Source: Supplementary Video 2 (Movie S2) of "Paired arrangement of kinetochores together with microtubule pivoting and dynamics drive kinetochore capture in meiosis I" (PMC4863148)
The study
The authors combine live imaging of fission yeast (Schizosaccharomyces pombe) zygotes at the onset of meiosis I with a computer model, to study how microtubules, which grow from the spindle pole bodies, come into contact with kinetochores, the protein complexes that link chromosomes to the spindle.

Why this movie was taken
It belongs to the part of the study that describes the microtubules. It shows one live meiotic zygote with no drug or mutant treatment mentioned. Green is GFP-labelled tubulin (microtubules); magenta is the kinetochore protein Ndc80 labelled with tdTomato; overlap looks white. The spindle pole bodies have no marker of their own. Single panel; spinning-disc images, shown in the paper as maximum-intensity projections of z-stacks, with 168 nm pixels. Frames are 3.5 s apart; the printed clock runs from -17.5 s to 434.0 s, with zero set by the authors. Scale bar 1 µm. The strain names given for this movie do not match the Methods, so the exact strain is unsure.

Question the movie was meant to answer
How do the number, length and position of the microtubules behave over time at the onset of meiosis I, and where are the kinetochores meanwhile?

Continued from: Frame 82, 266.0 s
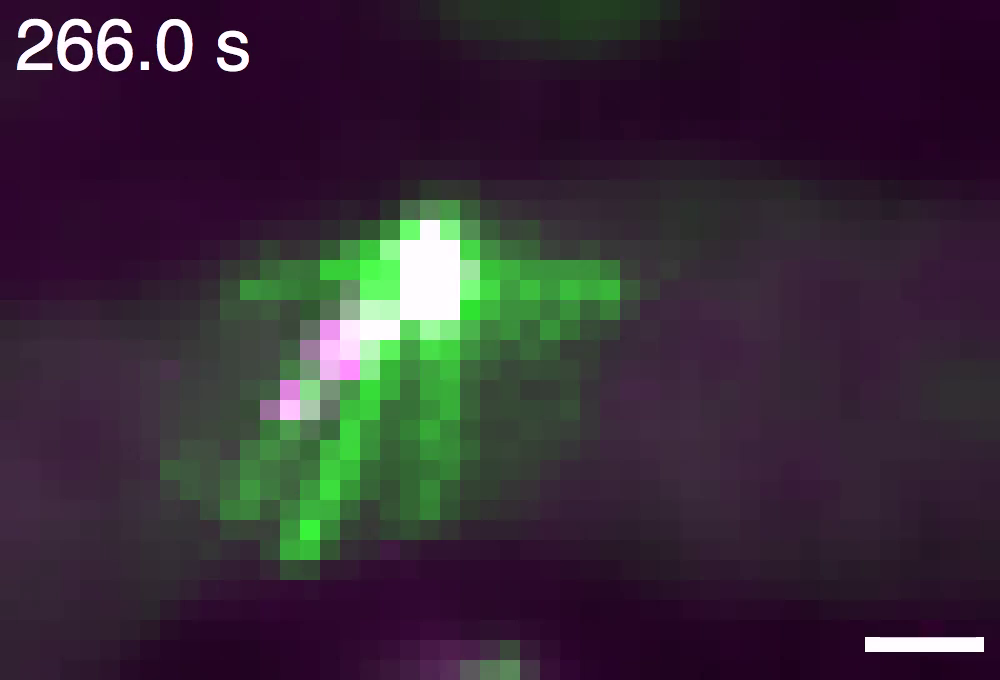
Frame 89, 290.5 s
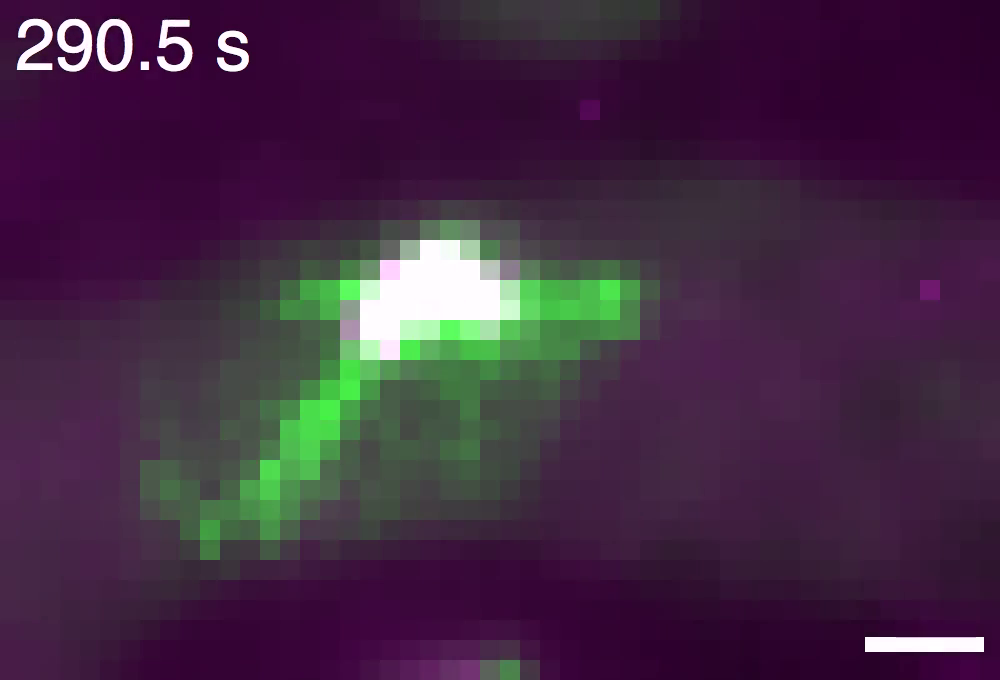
The zygote has brought the third kinetochore group close to the pole, partners together. Its trailing Ndc80 focus caught up with the leader by 273 s, about 1.2 µm out. The combined patch held near 1.0 µm until 283.5 s, then joined the edge of the polar cluster by 290.5 s. Catching up while the leader barely moved suggests transport of its own attachment, though linkage between homologues could help. Tubulin still extends nearly 2 µm beyond the cargo, which again favours lateral sliding.

The neighbouring strand swung roughly 20° in 10.5 s and aligned with the oblique microtubule in one bundle about 3 µm long. Strands separated again by 283.5 s, so the pairing was loose or only overlap in projection. The middle strand shortened and vanished within 7 s, consistent with catastrophe.

Ndc80 also spread to the pole's far side, broadening the polar cluster. Early pole separation could do this, but kinetochore rearrangement around one unresolved pole is equally possible.

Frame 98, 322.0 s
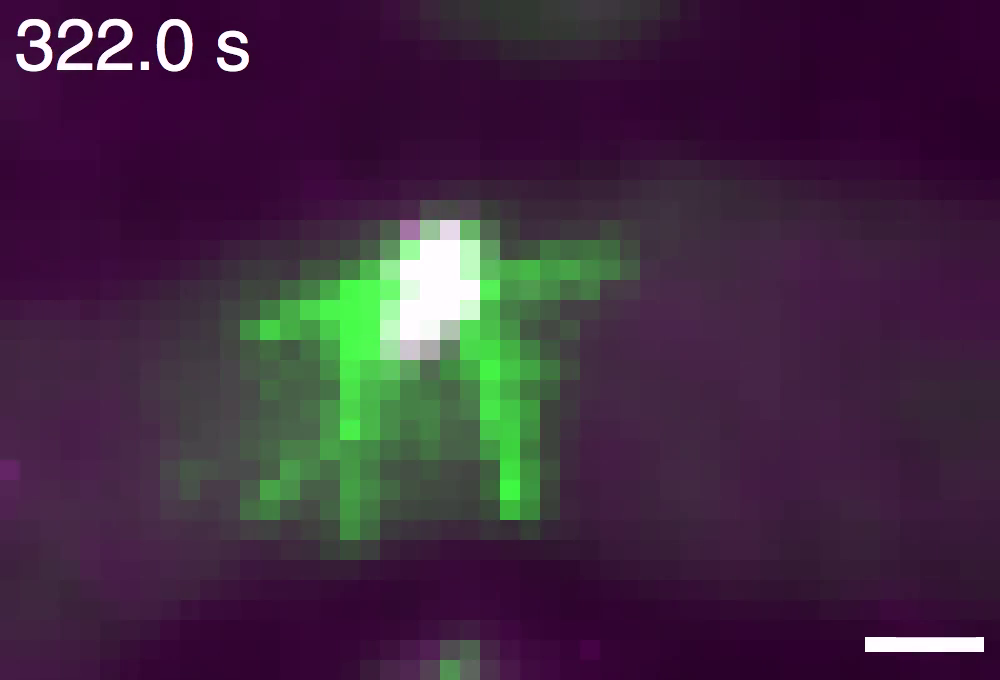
All of the zygote's visible kinetochores are now gathered at the polar region. The Ndc80 cluster drew back from the pole's far side, so that spread was transient, but it has not become compact. Its long axis turned by about 60° between 304.5 and 315 s and remains 1.2-1.3 µm long, with a width of about 0.8 µm. Kinetochores shifting around one pole could do this, and so could the turning of a short axis between barely separated poles. No separate focus remains outside the cluster, although earlier retreats mean this gathering may not be final.

The array keeps searching without visible targets. A microtubule or bundle on the far side grew from about 1.4 to 2.1 µm between 297.5 and 311.5 s, roughly 0.05 µm/s, while pivoting inward by about 25°. It then brightened, probably by bundling. The oblique bundle that carried the third group stayed near 3 µm until 311.5 s, then split into a fading oblique strand and a steeper one, consistent with loss of bundling.

These strands now seem to arise from either side of the Ndc80 cluster, about 1 µm apart. That could mean the poles are separating, but bent or splayed microtubules, or strong signal overlap hiding a shared origin, could look the same.

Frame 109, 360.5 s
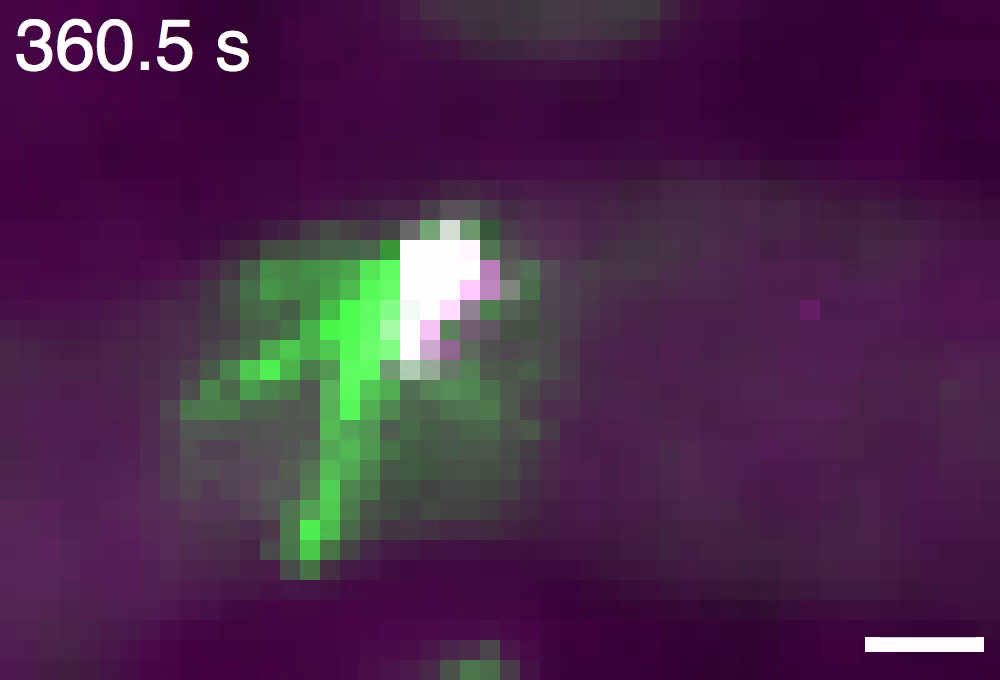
The zygote keeps its kinetochores near the pole while the microtubule array loses one side. A small Ndc80 focus stood about 0.7 µm from the polar cluster at 332.5 s, beside the steeper bundle, and had rejoined it by 336 s, so a kinetochore may have slipped out briefly and been recovered. The cluster was then compact, about 1 µm across at 339.5-343 s, and has lengthened again to about 1.4 µm, with weak signal spilling from the edge facing away from the remaining bundles. This fits kinetochores shifting around the pole.

The far-side bundle held near 2 µm until 346.5 s, swung outward by roughly 15°, dimmed and shortened by 353.5 s, and was gone by 360.5 s. Such abrupt loss fits catastrophe, probably after bundled partners were lost. The lateral strand pointing away from the kinetochores disappeared too. In contrast, the upper bundle grew from about 1.7 to 2.4 µm while swinging roughly 10-15° toward the steeper one, which persists near 2.8 µm. Growth and pivoting therefore continue without visible targets.

At 339.5 s, the now-lost bundle and the steeper one projected back to the same part of the cluster, so pole separation looks less likely than I suggested. No distinct bar-shaped spindle has formed.

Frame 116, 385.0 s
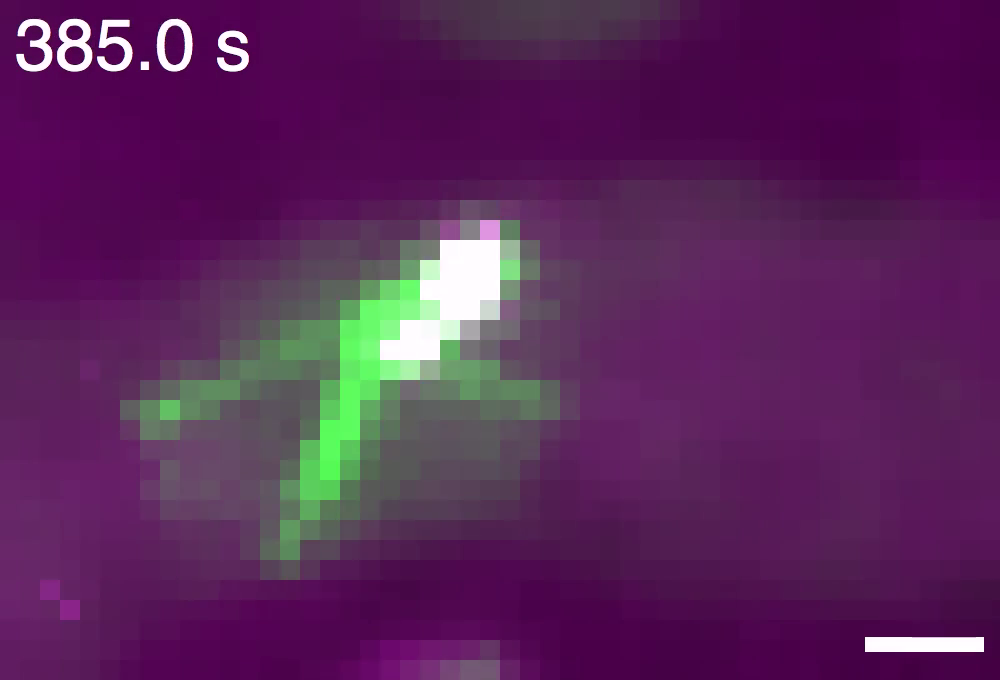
The zygote's gathered kinetochores have partly come apart again. By 364 s the elongated Ndc80 cluster had resolved into a large focus and a smaller one about 0.7-0.8 µm away, with strong tubulin beside and between them. The smaller focus lies almost where one appeared for a moment at 332.5 s, but this separation persisted to 385 s. A kinetochore group slipping out along a microtubule, as the second group did earlier, would look like this; so would early pole separation that takes kinetochores along. Microtubules also seem to have two origins: a new far-side one, growing from about 1.0 to 1.3 µm while pivoting nearly 20°, projects back to the smaller focus, whereas a short strand left the large focus in the opposite direction before vanishing by 385 s. That makes pole separation plausible, but without a pole marker it cannot be told from slippage.

The upper bundle reached about 3 µm but dimmed, while the steeper one briefly swung or splayed outward by 374.5 s, then partly returned and brightened, consistent with rebundling. No free Ndc80 target is visible for these microtubules.

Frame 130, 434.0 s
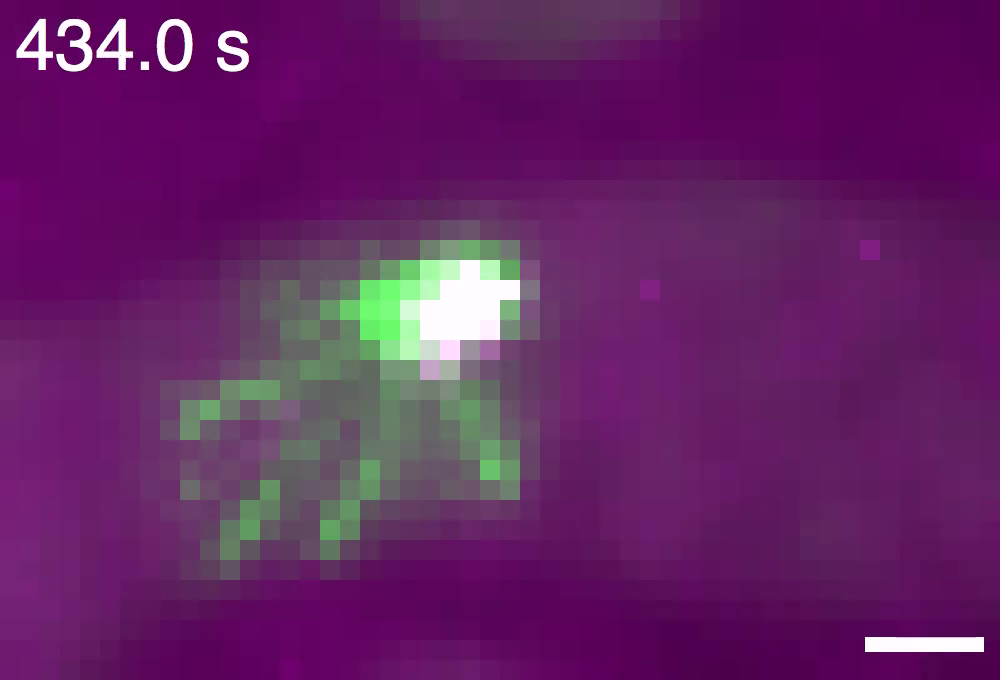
The zygote ends the recording with its visible kinetochores gathered at the polar region and a fan of thinner microtubules. The smaller Ndc80 focus rejoined the larger by 399 s, and the cluster shortened from about 1.5 to 1.1-1.2 µm and stayed so, so the possible pole separation I raised at 385 s is not supported. Strong tubulin remains on one side of the cluster, perhaps short bundled microtubules, but no bar-shaped spindle is visible.

The steeper bundle swung by 5-10° outward and reached roughly 3 µm, then shortened to 2.4 µm by 416.5 s. By 427 s only faint strands remained, consistent with depolymerisation and unbundling. The upper bundle had largely gone by 409.5 s, but another strand reached about 2.5 µm in that direction by 434 s, probably regrowth. A new middle microtubule grew from about 1.4 to 2.3 µm, near 0.05 µm/s, and the far-side one pivoted inward by roughly 35°, shortened, then regrew. Growth and pivoting thus outlast visible capture, suggesting that kinetochore arrival alone does not promptly stop the search.

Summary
At meiosis I onset, microtubules grow from the spindle pole region, shrink and pivot across the presumed nuclear area, and kinetochores that meet them are carried to the pole. At -17.5 s, Ndc80 lay scattered away from one intense tubulin focus. Three kinetochore groups, probably the three bivalents, came in one after another. The first ran poleward between 0 and 14 s at about 0.1 µm/s. The second started between 42 and 49 s and came in as two parts; its lagging part backed off repeatedly until it blended into the polar signal around 220-234 s. The third stayed free, despite long microtubules nearby, until the oblique microtubule made convincing contact around 203 s. It moved poleward from about 224 s and reached the polar cluster by 290.5 s. The cluster then turned and changed shape, lost a small focus for a moment at 332.5 s, split around 364-385 s and rejoined by 399 s. Microtubules kept growing, pivoting and vanishing to 434 s, and no bar-shaped spindle formed, whereas in another zygote of the same study (Movie S1) the gathered signal became a bar about 2 µm long.

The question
The movie answers this partly. About three to five strands or bundles were usually distinguishable, with no steady rise or fall in number (compare 112, 234.5 and 434 s). Most reached 1-3 µm, occasionally nearly 4 µm, growing at roughly 0.05-0.07 µm/s. They fanned from the pole mainly into the kinetochore-containing region and swung by 10-35° over tens of seconds; one turned through about 70° between 59.5 and 122.5 s. Kinetochores began mostly 1-2 µm out, and the third group stayed at about 1.5-2.4 µm until it was drawn in; all visible ones were polar by 290.5 s, apart from the later short excursions. Bundling hides true microtubule number, projection shortens apparent lengths, display brightness changes during the movie, and the poles and nuclear envelope are unmarked. One cell cannot give averages.

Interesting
1. Kinetochores within a group moved separately (49-66.5 s, 203-273 s), usually with tubulin extending beyond them. Homologues may be captured independently and slide along microtubule sides. Other work instead found mainly end-on pulling, with Dis1 making kinetochore-bound tips shrink (PMC9701203), and shrinking tips could be hidden in bundles here. I am fairly confident of the staggering, less of homologue identity or sliding. Marking one centromere pair and microtubule tips, and comparing cells lacking Dis1 with cells lacking a candidate motor such as Klp2, would test this.

2. The second group's lagging focus retreated by 112 s and again by 171.5 s, and Ndc80 left the cluster again at 332.5 and 364-385 s. In other wild-type meiocytes, retrieved kinetochores are mostly kept at the poles (PMC9701203). Attachment may slip or change from side-on to end-on, or a microtubule may regrow while holding it; early pole separation could explain the last split. Confidence is moderate, because foci overlap. Faster three-dimensional tracking with a pole marker would help.

3. The third group stretched toward the upper bundle before 112 s without being retrieved, so contact may often fail, or the two may only have overlapped in projection. Confidence is low. Measuring true three-dimensional distances and counting encounters per capture, in wild type and in kinetochore mutants, would distinguish these.

